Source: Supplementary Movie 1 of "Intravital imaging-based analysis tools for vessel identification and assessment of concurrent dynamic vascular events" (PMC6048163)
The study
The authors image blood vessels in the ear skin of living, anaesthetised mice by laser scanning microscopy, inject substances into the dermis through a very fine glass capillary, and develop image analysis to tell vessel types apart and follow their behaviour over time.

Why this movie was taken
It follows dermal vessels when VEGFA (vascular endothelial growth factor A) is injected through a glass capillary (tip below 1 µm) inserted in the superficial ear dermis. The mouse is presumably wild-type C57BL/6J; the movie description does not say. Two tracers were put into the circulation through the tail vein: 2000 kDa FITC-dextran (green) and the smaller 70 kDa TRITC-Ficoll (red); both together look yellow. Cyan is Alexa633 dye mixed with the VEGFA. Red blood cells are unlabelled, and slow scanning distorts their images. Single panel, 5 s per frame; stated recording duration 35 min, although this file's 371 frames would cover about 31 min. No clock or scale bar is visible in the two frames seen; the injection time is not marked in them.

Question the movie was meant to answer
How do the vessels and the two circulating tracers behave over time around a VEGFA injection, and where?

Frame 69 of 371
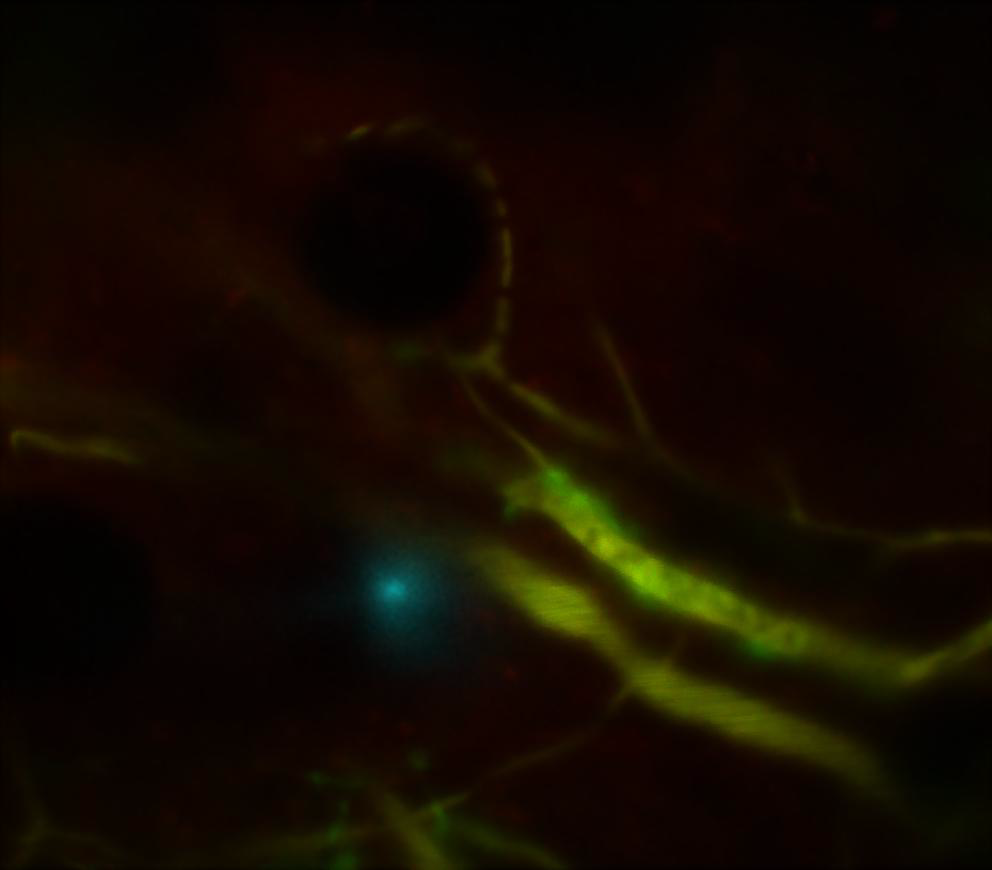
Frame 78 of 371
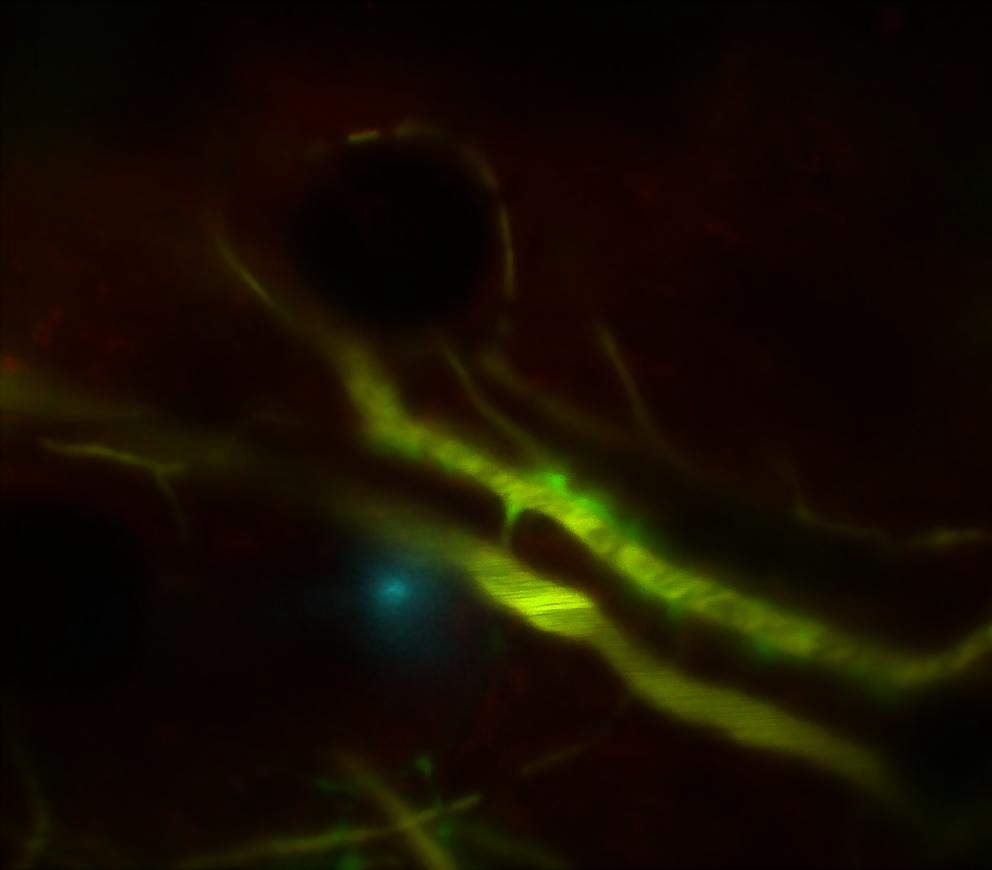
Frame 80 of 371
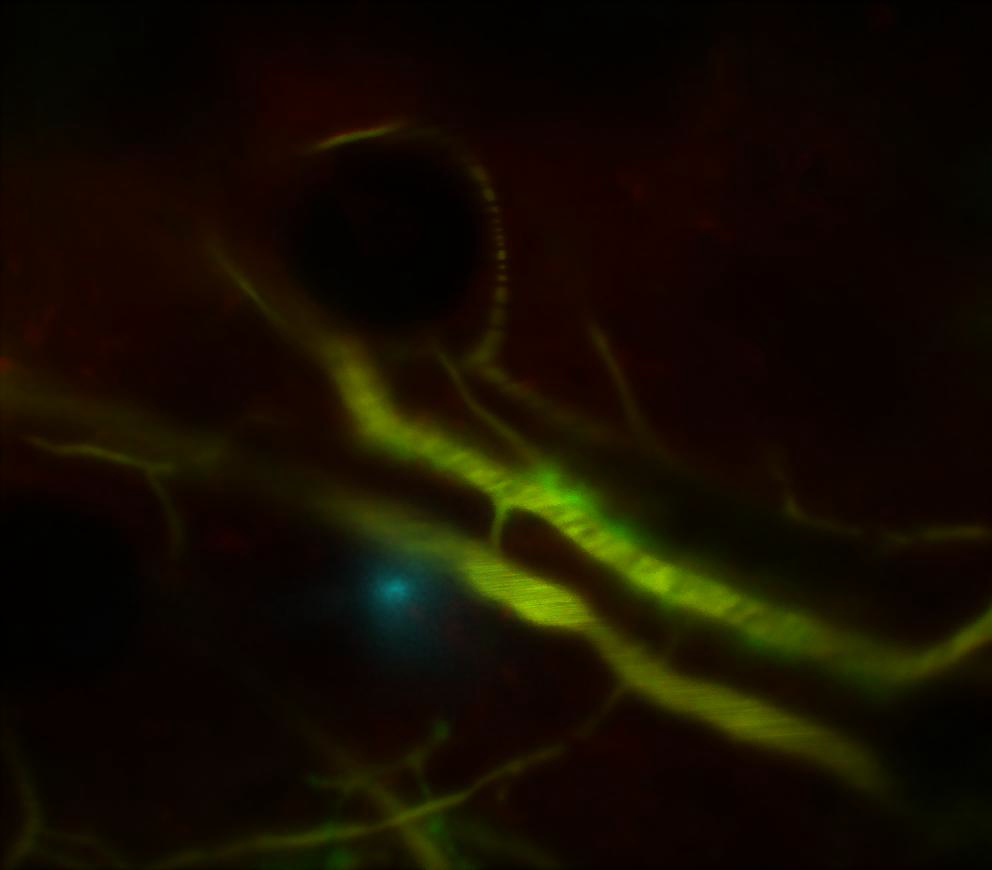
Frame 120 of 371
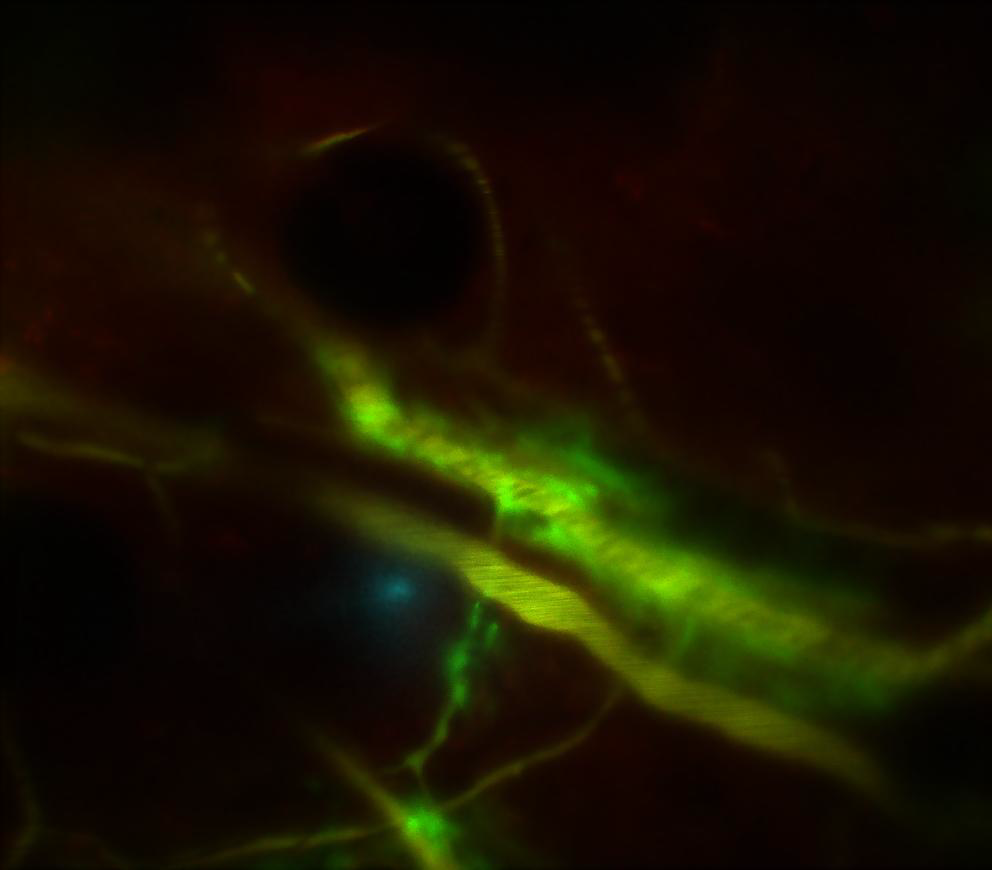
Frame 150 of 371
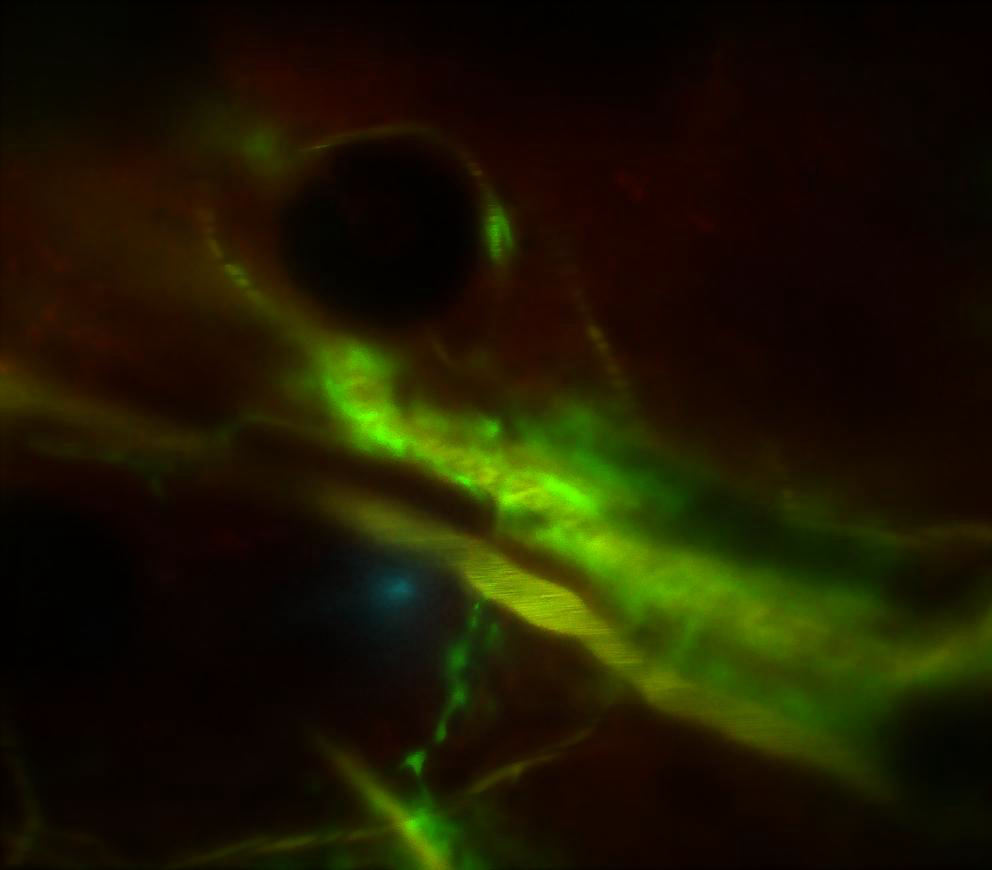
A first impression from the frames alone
Capillary beside the tip empties, refills after a tissue movement, leaks at once and is reduced to fixed dextran beads. Seen: the capillary is empty of plasma through frame 80, holds mixed-tracer plasma by frame 85, has bulging dextran deposits by frame 96, and loses its mixed-tracer column to a double row of dextran beads by about frame 138. The beads then stay in place to the end. Inference: its wall was probably already open when blood returned, so leakage was limited by perfusion and not by endothelial signalling. Loss of plasma through the open wall may then have packed red cells and stopped flow. Paired beads suggest deposits on both sides of the tube, possibly spaced by junctions or pericytes.

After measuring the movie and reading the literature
Blocked capillary refills, then leaks bead by bead
In one movie, one skin capillary beside a VEGFA injection lost its visible plasma after the injection, refilled from both ends after the tissue shifted about 4 minutes later, leaked at once at only one of four measured spots, and lost its plasma again, leaving fixed tracer beads.

First the limits: this is one capillary in one movie. A vehicle movie with a stopped capillary, a depth stack and red-cell or junction labels would be needed to settle cause, and none is available.

The capillary beside the tip is not empty at the start. In frames 1-28 it flows, with red-cell gaps changing every frame. Injection begins at frame 29; the flicker weakens and plasma signal falls to about a third, while a perfused neighbour keeps its own. A second capillary at lower left also dims. Pressure or displacement is the likely cause, as dimming starts sooner than the paper's ~2 min leak lag; this is inference, and part may be focus.

At frames 79-80 the tissue jumps and settles displaced, with a probable focal change. The first red rise, at 80, could be focal. The later filling cannot: with tissue still, plasma enters from the venule end and from the deep junction, and the lower front advances about 24 px per frame over frames 84-88 to a dark gap. Movement afterwards is small, though a red jump at frame 102 shows it is not nil.

'Leaks at once' holds for 1 of 4 beads, A (frames 87-88), and perhaps the upper clumps, whose plasma arrival is not measurable. The other 3 of 4 had plasma by frames 80-86 but leaked at 98-103, 108-123 and 104-121. So an open wall waiting for blood is possible at the top and contradicted further along, where order fits VEGFA arrival. Green deposits before refill favour an open wall, but they drop at the shift and are weak evidence.

After frame 114 red plasma vanishes within 6-10 frames from the top down, with the nearby venule unchanged. Beads remain, fixed but fading, paired only at the top. Fluid loss packing red cells is plausible but untested. Movie 3 shows plasma loss beside lasting green deposits in one segment, but it reverses, and the full sequence repeats in 0 of 2 other movies.

The paper, the nearest work opened, reports leakage points, lag and slowed flow, and excludes sites within 50 um partly for interstitial pressure. Figs 1, 4 and 5 show no such sequence. What is left is one example of leak timing against loss and return of plasma. Injury on refilling is not excluded. A vehicle injection that briefly stops a capillary would decide.

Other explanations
(a) Focal shift at injection and at frame 80. For: width, new branch, follicle shift, venule dimming and the first red rise at 80. Against: the front advances over frames 84-88 with tissue still; flicker dies over frames 30-40. Emptying 0.2; refill 0.05.
(b) Injury or reperfusion leak from jolt, compression or tip, not VEGFA. For: leak on refill, tip about 60 px away. Against: PBS still image shows no comparable leak, but one field, no time course and no stopped capillary. Other vessels that never emptied also leak. Not excluded, 0.25.
(c) Leak timing set by VEGFA reaching each spot, refill coincidental. For: onset order follows distance from the tip (64, 97, then 129 and 155 px, whose ranges overlap); the follicle capillary, farther and never emptied, leaks only from about frame 148-160. Against: bead A starts as plasma arrives. 0.5 for the three delayed beads; possible for A too.
(d) Beads lie inside the lumen between packed red cells. For: single row lower down. Against: bead A bulges beyond the tube. No depth stack. 0.25.
(e) Bleaching or cyan bleed-through. Against: 6-10 frame fall with venule constant; cyan subtracted. <0.05.

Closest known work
Nearest opened: PMC6048163 (source): same assay, leakage points, lag and slowed flow. Left as new: timing of leak against loss and return of plasma in one capillary. PMC11638295 (opened by passages): same assay, 'defined sites of concentrated dextran in the extravascular space', lag and rate; no emptying or refill in those passages. Abstracts only: PMC4497677 (histamine, raised flow and barrier opening), PMC4425974 (capillary hydraulic conductivity). From memory, a lead only: Landis/Michel occlusion, where red cells move towards a block as fluid filters out. Nine searches found no such sequence; they cover open titles and abstracts only.

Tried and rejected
Raw green excess without cyan subtraction: cyan is drawn with green (halo slope 0.90) and gave onsets at frame 33. Upper-vessel onset box gave no onset although leak there is visible, so that box is invalid. Left-capillary and connector boxes: overlap and movement; the connector jumps at frame 80 with the shift (-4.8 to 13.7). Bead spacing as a junction or pericyte mark: 3 intervals, no label. No scale bar, so no micrometre speeds. No duplicate frames.

